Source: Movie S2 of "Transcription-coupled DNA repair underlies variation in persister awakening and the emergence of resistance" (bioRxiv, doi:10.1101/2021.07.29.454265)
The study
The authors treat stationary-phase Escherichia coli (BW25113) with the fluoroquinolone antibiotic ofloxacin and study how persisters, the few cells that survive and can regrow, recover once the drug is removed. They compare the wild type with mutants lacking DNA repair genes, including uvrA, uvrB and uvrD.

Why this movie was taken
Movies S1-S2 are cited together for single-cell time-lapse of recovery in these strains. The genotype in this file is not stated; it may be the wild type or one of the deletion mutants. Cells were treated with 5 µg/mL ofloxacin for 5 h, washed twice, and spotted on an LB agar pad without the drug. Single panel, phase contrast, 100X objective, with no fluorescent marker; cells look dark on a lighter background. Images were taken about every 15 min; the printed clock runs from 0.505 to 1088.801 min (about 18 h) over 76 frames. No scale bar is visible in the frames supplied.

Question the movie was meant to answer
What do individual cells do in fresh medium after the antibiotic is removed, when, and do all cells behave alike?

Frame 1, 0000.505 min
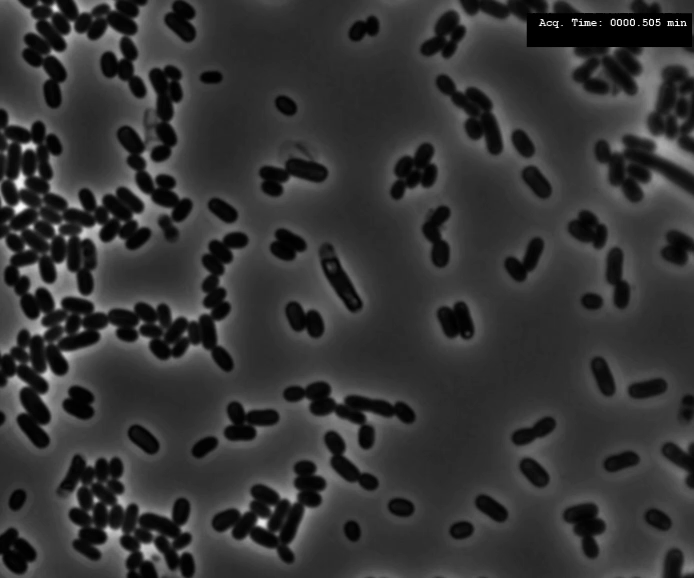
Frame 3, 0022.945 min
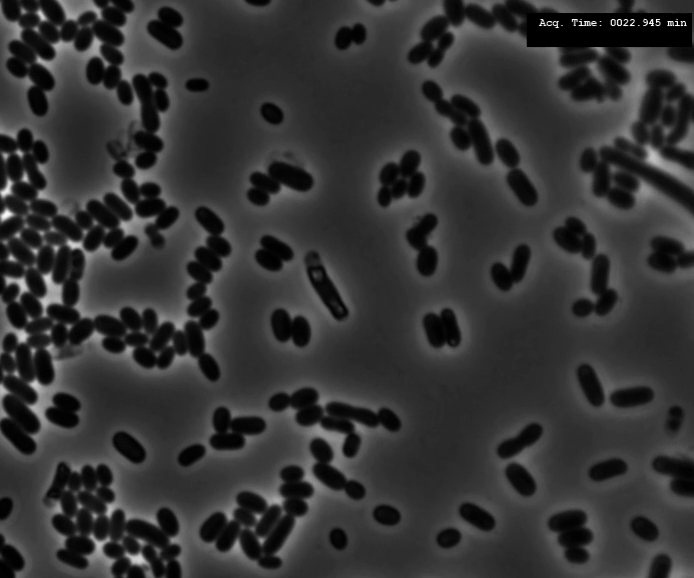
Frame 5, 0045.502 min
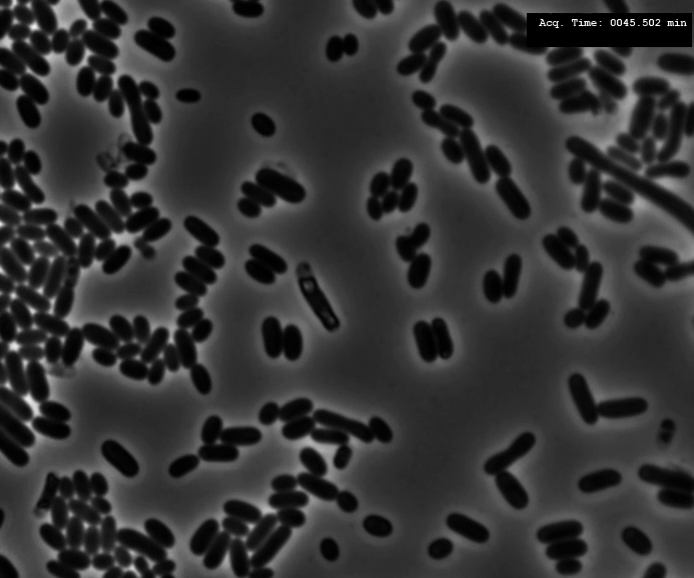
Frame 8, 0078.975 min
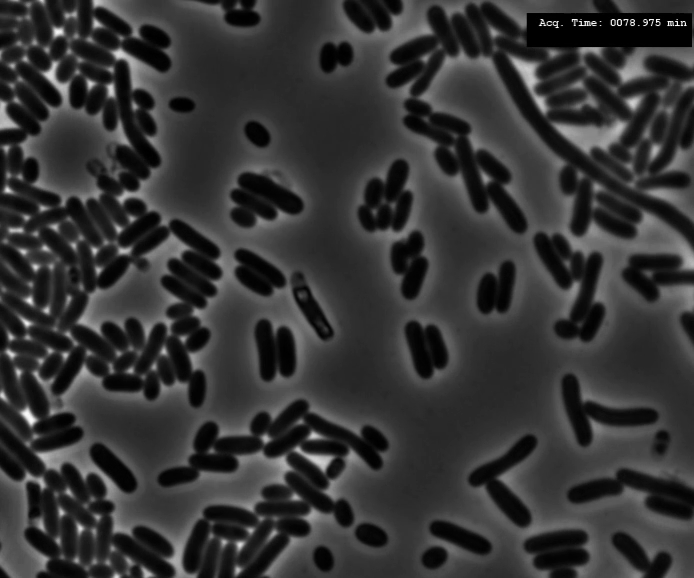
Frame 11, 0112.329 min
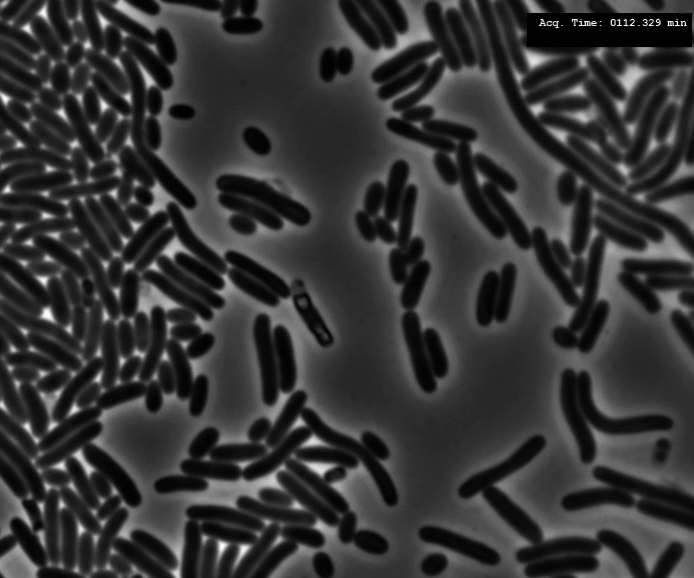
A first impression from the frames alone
The survivor was the late starter, with an opposite fate from the cell touching it. Seen: two cells of similar starting size touch from the first frame. One lengthens early to nearly three times its length by 112 min and then stalls; the other lags and later founds the only clear recovering population. They share medium and local space. Inference: they may be sisters, and a longer lag could leave time to repair breaks before replication restarts, while early growth could make damage fatal. Only one pair is involved, so chance is a serious alternative.

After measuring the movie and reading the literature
Late-starting cell survives; its early-starting neighbour stalls
In one touching pair of bacteria recovering from an antibiotic, the early grower stalled without dividing while the slow starter founded a new population, but other movies show many slow starters that found nothing, and the source paper already reports the average difference.

Whether a longer lag lets a cell survive cannot be tested on these movies: there is one pair, no imposed delay, no repair marker and no known kinship. What follows is one pair and its setting.

Two E. coli cells lie side by side when the movie starts, about 31 and 33 px long. The left cell lengthens at once, doubles by 84 min, reaches 3.8 times its length near 169 min and then stops without a visible division. The first reader put the stall at 112 min, about an hour too early. The right cell barely grows for two hours, doubles near 155 min, then grows exponentially with a 43 min doubling time to at least 14 times its starting length. It is one filament until 289 min, broken by 304 min, and both its arms are seen septating into the recovering patches. The observation therefore holds for this pair.

In this movie the founder doubled last of nine measured doublers; seven isolated neighbours doubled at 70-112 min. Yet at least two cells were later still and founded nothing visible.

The other movies are less kind. In S3 the founder also doubled last, of nine, but the second-latest cell was still undivided at frame 60 and five cells never grew. It was also the longest cell at the start. In S1 a closer look reversed my first reading: the isolated late cell does not divide, and the founder is a cluster cell about seventh of eleven to double, with four later cells that did not divide while followed. Other dividing groups in S1 were not traced, and S4 was not measured. So one of three other movies agrees, and late start is not sufficient in any of the three movies measured.

The paper already reports slower elongation of persisters during the lag, plots both lag distributions, and speculates that halting growth resumption favours repair and survival. Its persister lags begin at 75 min, so late start is not necessary either. A study with the same drug and dose found no consistent growth feature separating survivors.

On cause, growth inhibition after fluoroquinolones raises survival in population assays. Against it, in the source, losing mfd shortens lag without lowering survival, losing uvrD lengthens lag with fewer survivors, and thiourea shortens lag without changing survivor number. These are confounded, but favour lag as a marker.

The survivor's fading polar dot resembles foci that dissolve when starved cells regrow; one cell makes it only a lead. The finding is real for this pair, already in print as an average, and of low interest.

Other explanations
1. Lag is a marker, not the cause: the survivor had less or more repairable damage, or more chromosome copies. For: late start is not sufficient (2 or more cells in S2, 4 in S1, 1 late plus 5 never-starters in S3); source Fig. 4A-B, delta-mfd has shorter lags without fewer persisters; delta-uvrD longer lags, fewer survivors; thiourea shortens lag without changing survivor number (Fig. S4D caption). Against: genotype confounds these; post-drug growth inhibition raises survival elsewhere (PMC13592689). About 45%.
2. Delay gives repair time. For: that inhibition work; S3. Against: rival 1's points and S1. About 20%.
3. Chance in one pair. For: three traced founders in all, one of them mid-ranked. Against: two of three were the last to double. About 30% for the lag-survival link; the growth curves themselves are not noise.
4. Polar aggregate or starvation damage set the delay. For: the fading dot. Against: one cell, no marker. About 5-10%, may coexist.
5. Sister asymmetry: kinship cannot be told; cells already touch in frame 1 and clumps are common.
6. Crowding stalled the left cell: open agar remained while its neighbour grew. Under 5%.

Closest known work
Nearest: the source preprint 10.1101/2021.07.29.454265 (opened), same assay; reports the average difference and the repair-time idea. Left as new: only the within-pair comparison, n = 1.
PMC6414640 (opened, passages): same drug, dose and duration; 5 tracked persisters and 25 non-persisters; persisters filament then septate. Speaks against the claim: no consistent growth or elongation feature separated the groups.
PMC13592689 (opened, passages): transient growth inhibition after fluoroquinolone raises persister levels, via recA/uvrD; population assay, no single cells.
PMC8858994 (opened, passages): delayed regrowth from stationary phase with dissolution of polar phase-bright foci; resembles the survivor's dot, no fluoroquinolone comparison.
PMC12787295 (opened, passages): review of lag-phase repair.
PMC6341109, PMC11077951 (abstract openings only): regrowth-delay bodies; chromosome number and fluoroquinolone persistence.

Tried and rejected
My first report named the isolated late cell as S1's founder; zoomed tracking showed it does not divide and a mid-ranked cluster cell does, so S1 no longer counts as a repeat. It also treated S3 (579,215) as supporting because still growing at frame 50; it stays undivided to frame 60. Ridge segmentation merged touching cells. Automated bright-spot count was swamped by the clock and gaps between cells. Linear versus exponential growth as discriminator: left cell slightly better linear over 34-154 min (rmse 2.4 vs 3.2 px), better exponential over 34-90 min; dropped. Stall at 112 min rejected; it is near 169 min.

